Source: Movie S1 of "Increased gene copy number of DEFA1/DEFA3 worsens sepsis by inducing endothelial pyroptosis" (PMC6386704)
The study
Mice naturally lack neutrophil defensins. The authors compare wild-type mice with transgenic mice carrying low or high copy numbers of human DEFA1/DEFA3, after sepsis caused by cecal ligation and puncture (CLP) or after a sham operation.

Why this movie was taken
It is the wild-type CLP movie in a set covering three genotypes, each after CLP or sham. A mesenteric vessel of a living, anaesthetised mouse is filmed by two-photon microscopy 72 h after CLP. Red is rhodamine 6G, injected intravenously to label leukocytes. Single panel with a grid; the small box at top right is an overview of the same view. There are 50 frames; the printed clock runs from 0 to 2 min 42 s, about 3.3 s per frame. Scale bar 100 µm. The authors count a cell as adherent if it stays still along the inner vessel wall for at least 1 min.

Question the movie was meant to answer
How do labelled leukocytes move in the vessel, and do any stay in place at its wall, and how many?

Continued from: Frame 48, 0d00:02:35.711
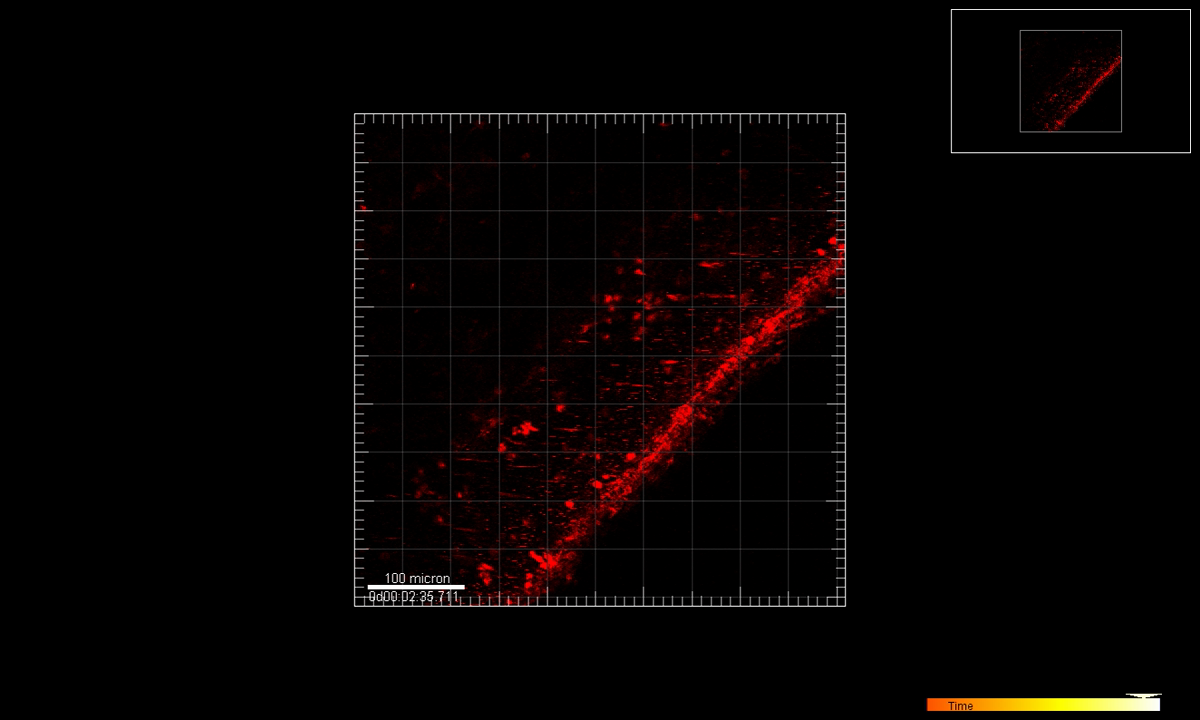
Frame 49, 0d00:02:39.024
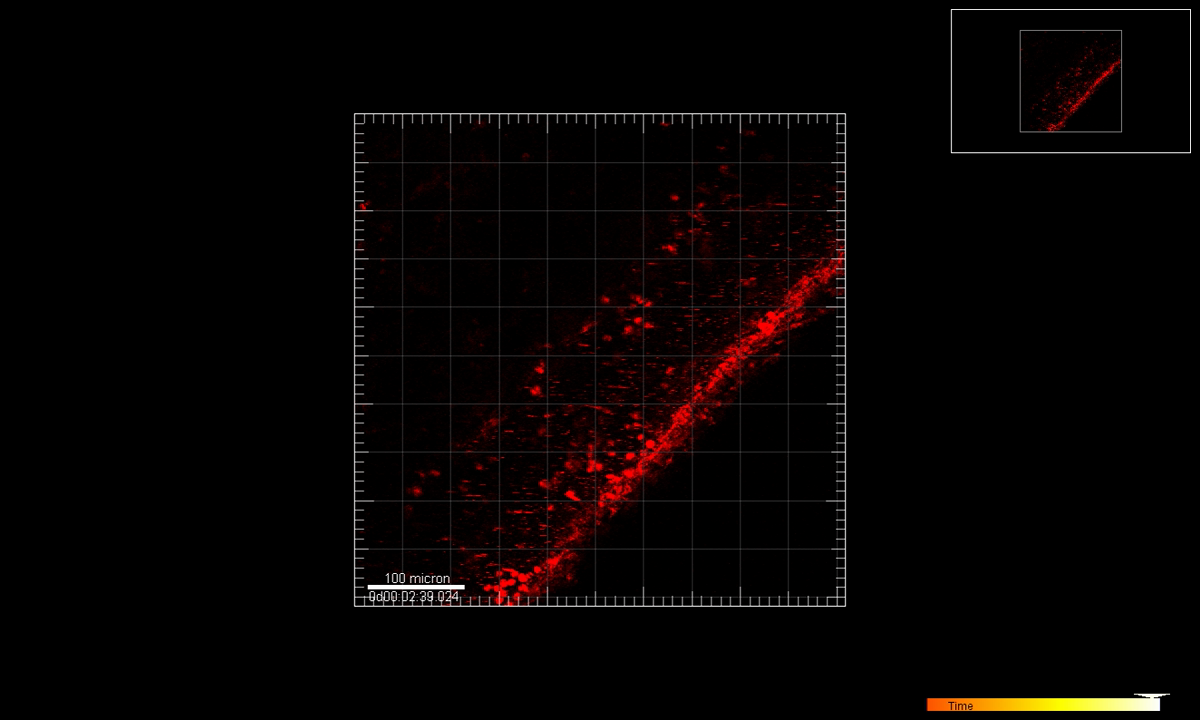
The endothelium meets another pulse of leukocytes, and the supply behind it continues. About a dozen rounded bodies, some reaching well into the lumen, now crowd mid-wall. Those from the lower-end clump would have travelled about 120 µm at roughly 37 µm/s, like earlier waves. About ten touching cells refill the lower end just upstream of that vanished clump, so they are probably newcomers.

The held body stays in its place as this pulse surrounds it, at 159 s. Crowding hides part of its outline, but its position relative to the wall has not changed.

The small group leaving the upper bright wall has gone, while a clump of uncertain origin appears lower on that stretch. Along the faint wall, the lower clump gives way to two bodies 40–60 µm farther up, suggesting slower travel near 12–18 µm/s. A few dim bodies at its middle recur in place; these are probably wall tissue, since patches there have stayed put through much of the movie, though brief pauses are possible.

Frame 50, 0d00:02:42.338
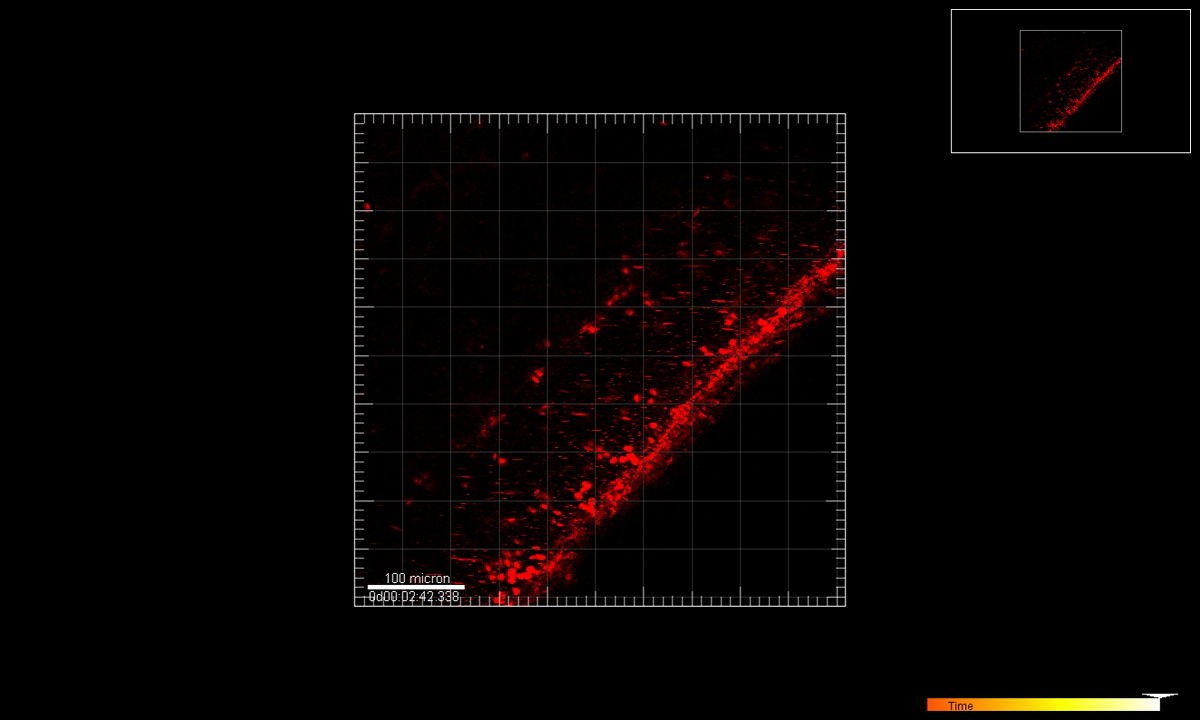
Leukocytes keep streaming along the endothelium, and the movie ends with one body still in place among them. The mid-wall crowd has rearranged, while about seven rounded bodies now sit 120–150 µm farther up the bright wall; if they came from that crowd, they travelled at roughly 37–47 µm/s, like earlier waves. Two new mid-wall clumps stand where the lower-end cells could have arrived, and about fifteen bodies refill that end.

The held body is touched by several newcomers, which blur its outline, but a body still fills its exact place. It has been there in every frame, 162 s in all, well beyond the authors' minute. On the faint wall, two bodies have become a close pair near the upper one's place, suggesting a pause or slow rolling.

This septic vessel therefore shows abundant transient traffic, probably selectin rolling mixed with near-wall flow, and one probable integrin-arrested leukocyte. The body could instead be a fixed wall cell, and cells hidden against the bright wall remain possible. Whether defensins change this needs the other genotypes.

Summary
In inflamed venules generally, endothelial selectins slow passing leukocytes, and chemokine-activated integrins then stop them on ICAM-1. In this septic wild-type mesenteric vessel, leukocytes repeatedly passed close to the endothelium, and nearly all moved on, while one body on the luminal face of the bright wall stayed in place for all 162 s. Streaks throughout the lumen indicate continuing blood flow. All but one of the first five-cell group had gone by 3.3 s, and small groups came and went until about 40 s. Bunched waves then appeared at the lower end, mid-wall and upper bright wall in that order, clearest at 86–93 s and 103–106 s, with a lull near 113 s. If the same cells were involved, most waves travelled at roughly 25–60 µm/s. Leukocytes in mouse mesenteric veins elsewhere rolled at about 60 µm/s at rest and 7 µm/s after endotoxin (PMC3919751), so fast rolling is plausible, but slow near-wall flow is not excluded. From about 126 s traffic was heavier, spreading across the lumen by 132 s and continuing, less densely, to 162 s.

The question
Labelled leukocytes mostly pass in transient groups, apparently up the vessel: near-wall cells in successive frames match best when shifted about 90–160 µm that way, and not in the opposite direction. I count one body that meets the one-minute criterion. It is about 10 µm across, stands at mid-wall, is present in every frame and moves only with the tissue beneath it, while visitors touch it and leave. It is most likely an adherent leukocyte; a wall cell bulging into the lumen would look the same, since rhodamine 6G is not leukocyte-specific. The count is a minimum: the bright wall could hide still cells, some faint-wall patches stay put, and 3.3 s sampling prevents tracking of the moving cells. One genotype cannot show what defensins do.

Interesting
1. Leukocytes arrive in pulses, often some 10–20 s apart. Upstream release, branch flow or vasomotion could bunch them; breathing-related focus shifts could mimic this. I am fairly sure of the bunching, unsure of its cause or regularity. Faster imaging with a plasma dye, respiration recording and upstream views would test it.

2. Rounded cells in the lumen and along the walls become about four times as abundant after about 126 s. Falling shear, more circulating leukocytes or greater selectin capture could explain it. The bright wall moved about 5 µm lumenward between 126 and 132 s and had largely moved back by 142 s, yet the cells stayed more abundant, so a tissue or focus shift is at most part of the cause. I am fairly sure of the increase, with low confidence in its cause. Longer volumetric imaging with flow measurement, then P-selectin blockade, would separate these.

3. One body holds while dozens of leukocytes pass over the same stretch of endothelium. Either that leukocyte alone had activated its integrins, or it sits on a small patch rich in chemokine or ICAM-1, or it belongs to the wall. I am confident that it stays, moderately confident that it is a leukocyte. Ly6G labelling, a luminal plasma dye and integrin blockade would test this.

